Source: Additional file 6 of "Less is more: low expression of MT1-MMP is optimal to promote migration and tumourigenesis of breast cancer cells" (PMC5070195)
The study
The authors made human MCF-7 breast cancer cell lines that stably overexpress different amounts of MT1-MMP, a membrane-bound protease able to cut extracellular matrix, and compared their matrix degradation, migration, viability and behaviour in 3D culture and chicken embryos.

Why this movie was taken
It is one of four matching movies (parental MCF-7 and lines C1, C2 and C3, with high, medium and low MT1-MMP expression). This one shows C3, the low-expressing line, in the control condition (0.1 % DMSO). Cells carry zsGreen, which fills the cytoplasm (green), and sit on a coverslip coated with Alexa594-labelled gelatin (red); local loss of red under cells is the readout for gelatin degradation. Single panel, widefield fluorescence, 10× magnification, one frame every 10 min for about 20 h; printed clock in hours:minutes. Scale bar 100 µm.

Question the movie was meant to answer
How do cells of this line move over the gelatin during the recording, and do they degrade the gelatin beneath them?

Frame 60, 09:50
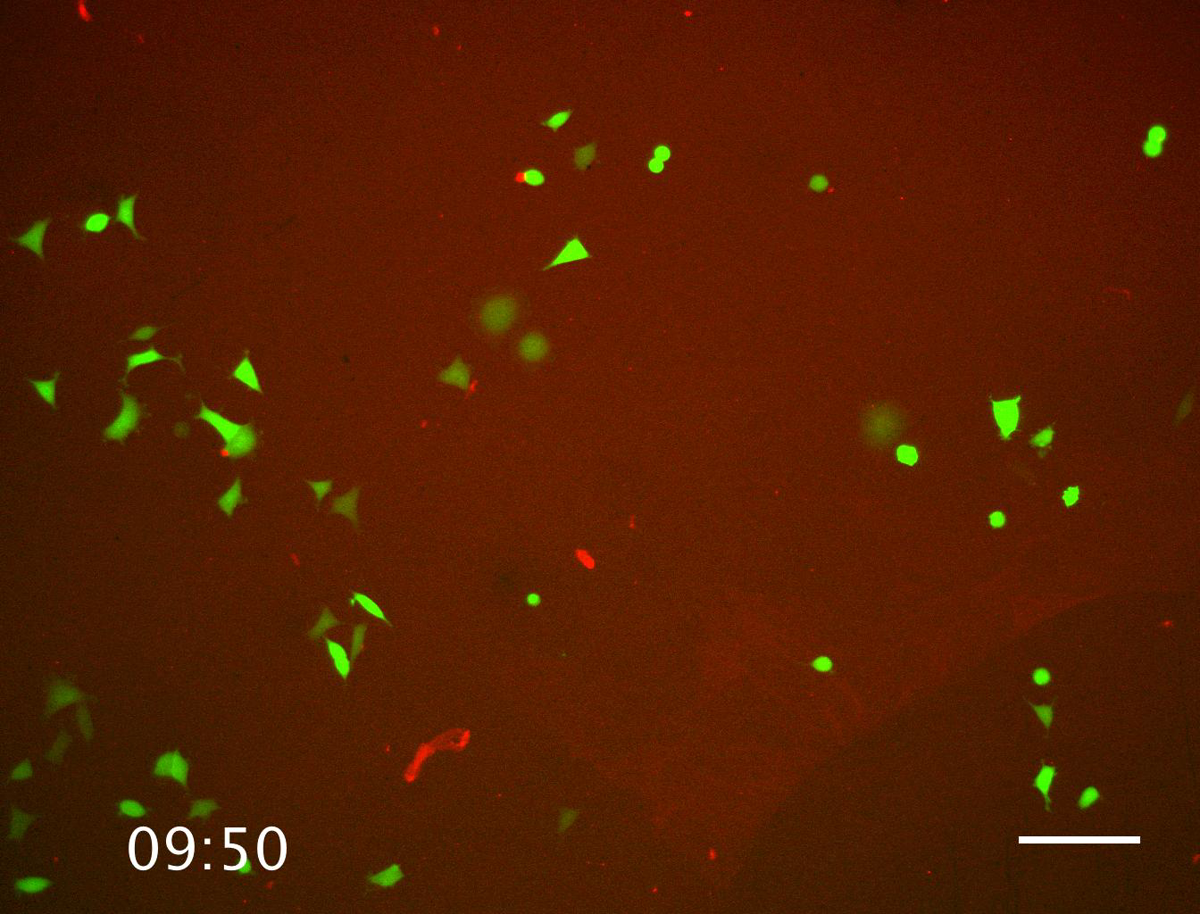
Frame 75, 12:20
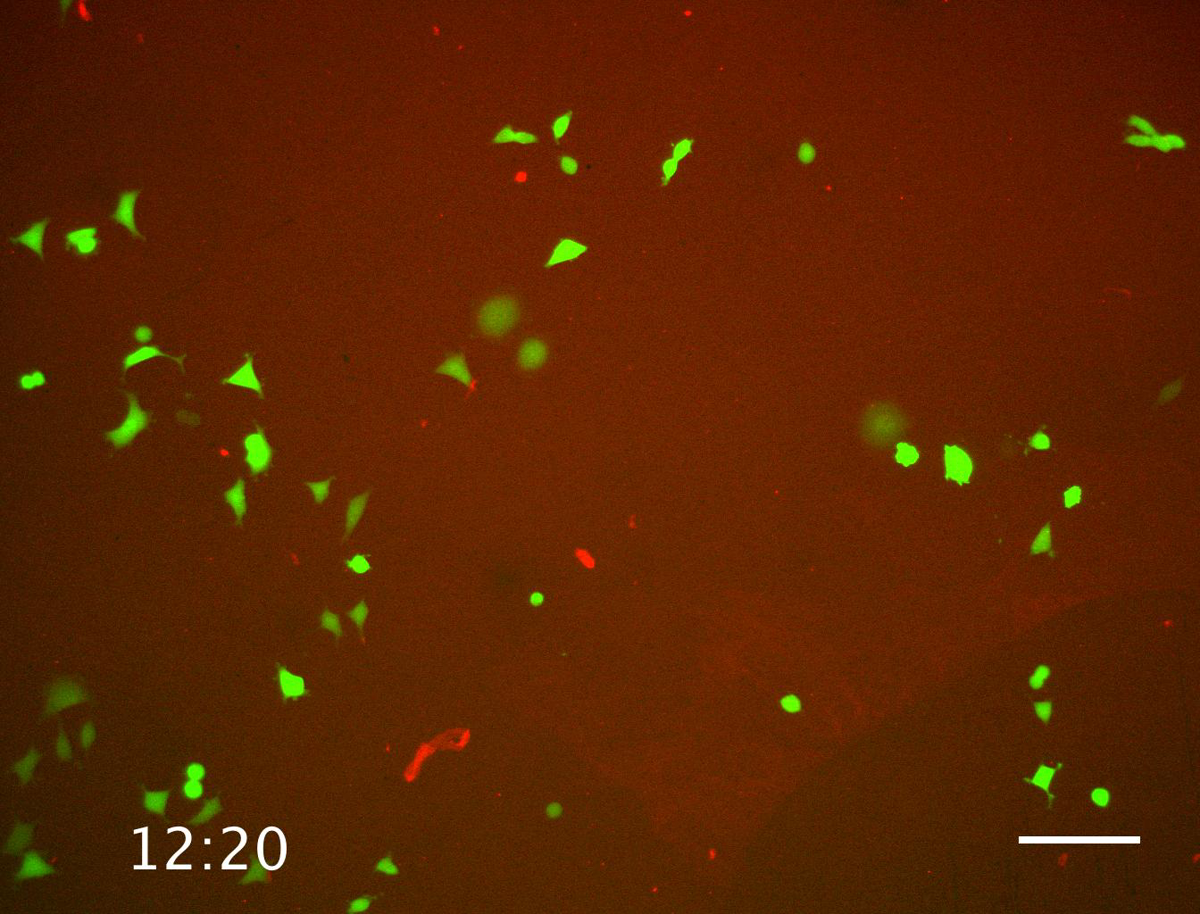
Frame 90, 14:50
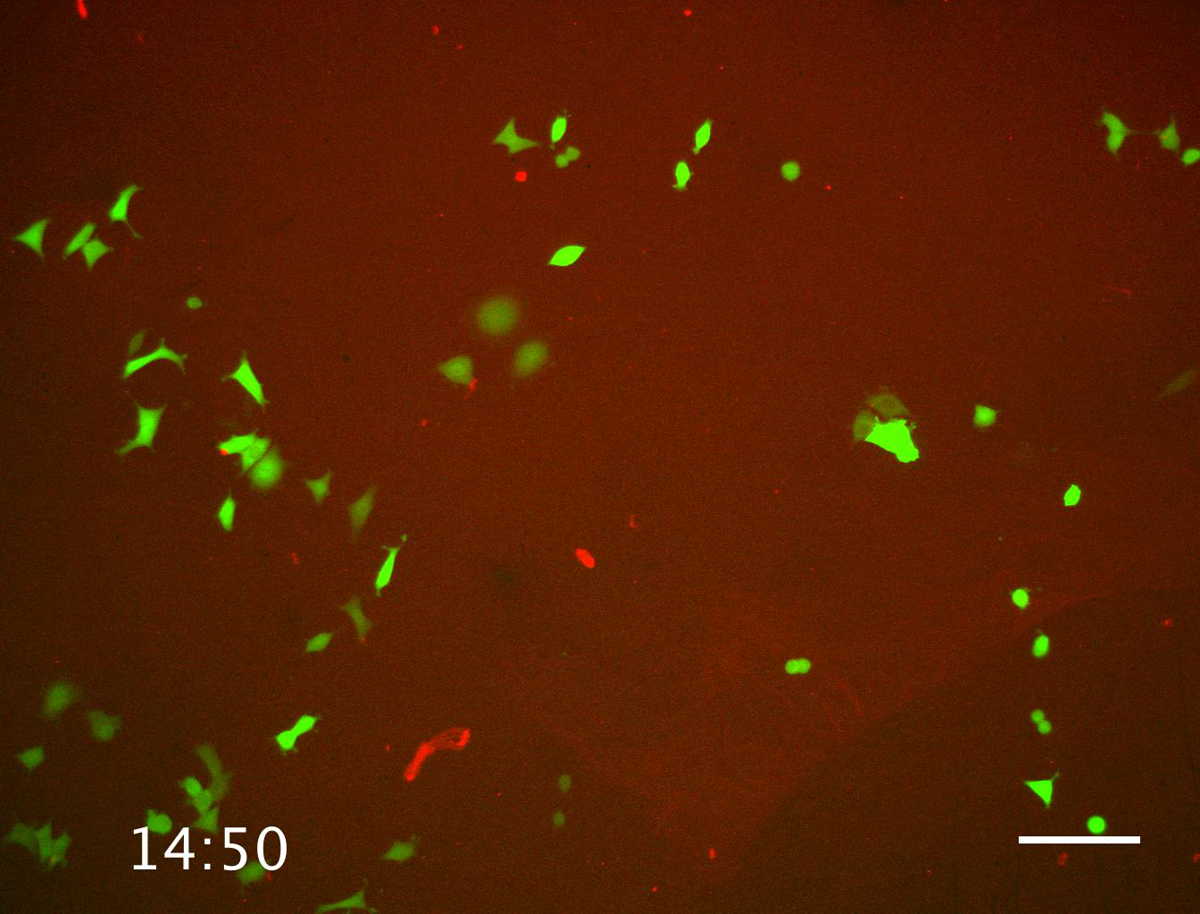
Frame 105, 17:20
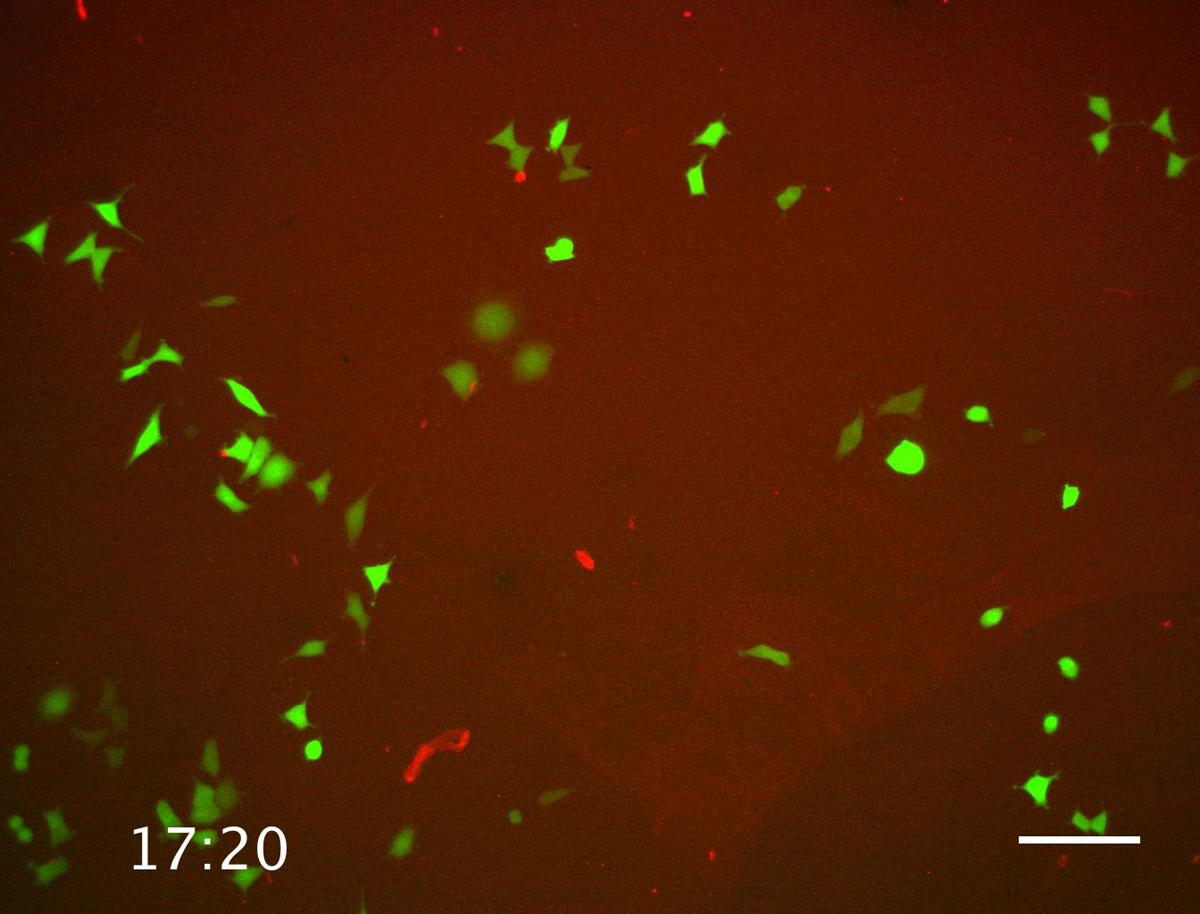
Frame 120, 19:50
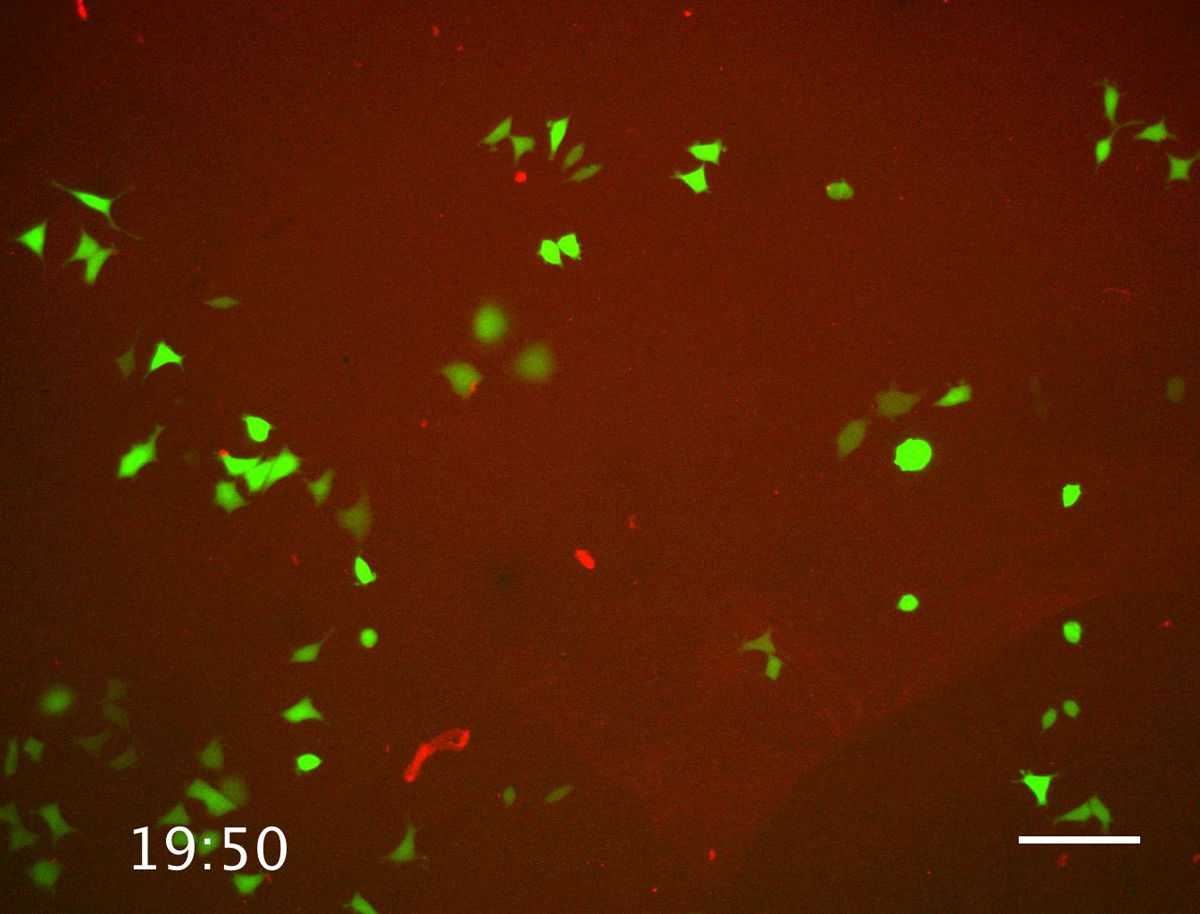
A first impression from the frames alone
Two cells become one persistent round body: possible cell-in-cell event (entosis) as well as fusion or overlap. Frames: a small compact cell holds its position for about 13 h. The large cell reaches it by about 13:10, they form one mass, and from about 16:20 one round body of about 28 µm remains until 19:50. A second lobe shows only at 16:50, and the small cell is not clearly seen to leave. Established: MCF-7 cells are known to form cell-in-cell structures by entosis, favoured by weak matrix adhesion and cadherin contact. Inference: internalisation would explain the summed volume, the lasting roundness and a brief re-emerging lobe. Cytoplasmic zsGreen in widefield cannot distinguish it from stacking, fusion or a failed division.

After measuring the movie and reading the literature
Round cell body probably a division, not cell-eating
A large moving breast cancer cell merged its outline with a small stationary one and the mass became a lasting round body, but the rounding and brief two-lobed stage match ordinary cell divisions in the same movies, and whether the small cell went inside cannot be seen.

What cannot be tested comes first. The movie has one cytoplasmic colour, clipped across both cells, and no DNA or membrane marker. Entry of one cell into another cannot be seen here.

The described event is real, and it is one event. A small bright cell held its place for 13 h. A large motile cell touched it at 13:10 and the two shared one outline from about 13:20. The mass stayed spread for over two hours, with an edge lobe that may be the small cell, then rounded from 1573 to 884 px within 30 min. It was a near-perfect 27.9 µm circle for three frames, a dumbbell at 16:50, and single again ten minutes later, compact but blebbing to the end.

The decisive comparison is with ordinary divisions. Searching four movies for round cells that become two-lobed gave 20 other events that look like divisions, in parental, C1, C2 and C3 cells. They show the same sequence: round, then two lobes in one frame. In 3 of 20 the daughters clearly close up again into one compact outline within 2-5 frames, and a few more do so loosely. The dumbbell and its disappearance, which the first reader took as a re-emerging engulfed cell, therefore have an ordinary match. I put a division attempt at about 70%.

Not everything fits. The candidate is twice the area of any control before division (883 against at most 439 px), its lobes are less equal (0.68 against 0.72-0.99), it re-merged in a single frame, and it never re-spread. The large cell alone was already bigger than the controls (605-678 px), so size is only partly explained. The sum of both cells as spheres predicts about 740-860 px, so the small cell may be within the outline; attached, overlapping, internalised and fused all remain possible. Touching bright cells at top right never became near-circular (0 of 63 frames), against a simple tight pair.

Entosis of adherent MCF-7, including during mitosis, is published. The published host stays flat for about 8 h, whereas this mass rounded about 3 h after contact, and no gradual entry was seen. I give division with the small cell outside 50%, cell-in-cell 20%, a non-dividing pair 17%, fusion 10%.

No second lasting merger appeared in the three other movies, a weak test. The paper shows the body at 20 h in Fig. 6a without comment; Fig. 3 does not help. Score: low.

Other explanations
1. Small cell inside the large one (entosis), with or without division: about 20%. For: no small lobe shows on the circular outline in frames 99-101; body size fits the two cells added as spheres (about 740-860 px predicted, 883 seen), though growth and mitotic swelling of the large cell could also give it; MCF-7 do this. Against: no gradual entry seen; published adherent MCF-7 hosts stay flat for stages I-II, about 8 h, while this mass rounded about 3 h after contact; the dumbbell and re-merging have an ordinary match in divisions.
2. Two separate cells in a tight pair, no division, briefly apart at 102: about 17%. For: lobes are unequal (700, 480 px) like the original cells. Against: the smaller lobe exceeds the small cell (385-390 px); bright touching cells at top right never became near-circular (0 of 63 frames), while the candidate stayed compact 18 frames in a row; the timing fits division.
3. Fusion, with or without later division: about 10%. For: additive size, single outline. Against: possible separate lobe for 2 h; no evidence of mixing.
4. Other, such as dying or detaching cells: about 3%.

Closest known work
PMC5624876 (passages read): entosis in adherent MCF-7, stages of about 1, 7, 3, 3 and >24 h; 4 of 13 inner cells exited. Same: cell line, adherent culture. Differs: entry and vacuole seen directly; host flat early.
PMC5505699 (passages read): mitotic entosis in untreated adherent MCF-7 by time-lapse. Same: cell line and probable mitotic rounding near a neighbour. Differs: there the mitotic cell is internalised by a spread neighbour; here the whole mass rounds.
PMC8885815 (most of the text read): reversible entrapment of MDA-MB-231 in RPE1. Same: release is possible within hours. Differs: two cell types and colours, confocal.
PMC9816111 (not opened, abstract): cell-in-cell with abnormal division in mouse brain; a lead only.
Left as new: nothing established; only an unresolved single example.

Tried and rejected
Internal ring in green: saturated. Red channel as unsaturated view: only compression ringing. Summed green: follows area because of clipping. Halo as a height measure: too noisy. Lobe sizes at 102: fit neither the original cells nor equal daughters exactly. My first reading, a non-dividing tight pair, was demoted after the division comparison. Exact vertical stacking: unlikely, since 883 px exceeds the large cell's own rounded 605-678 px, unless it grew. The dim cells beside the body are not the lost small cell; they come from a dim cell that split at frames 82-83. Drift and repeated frames: none.

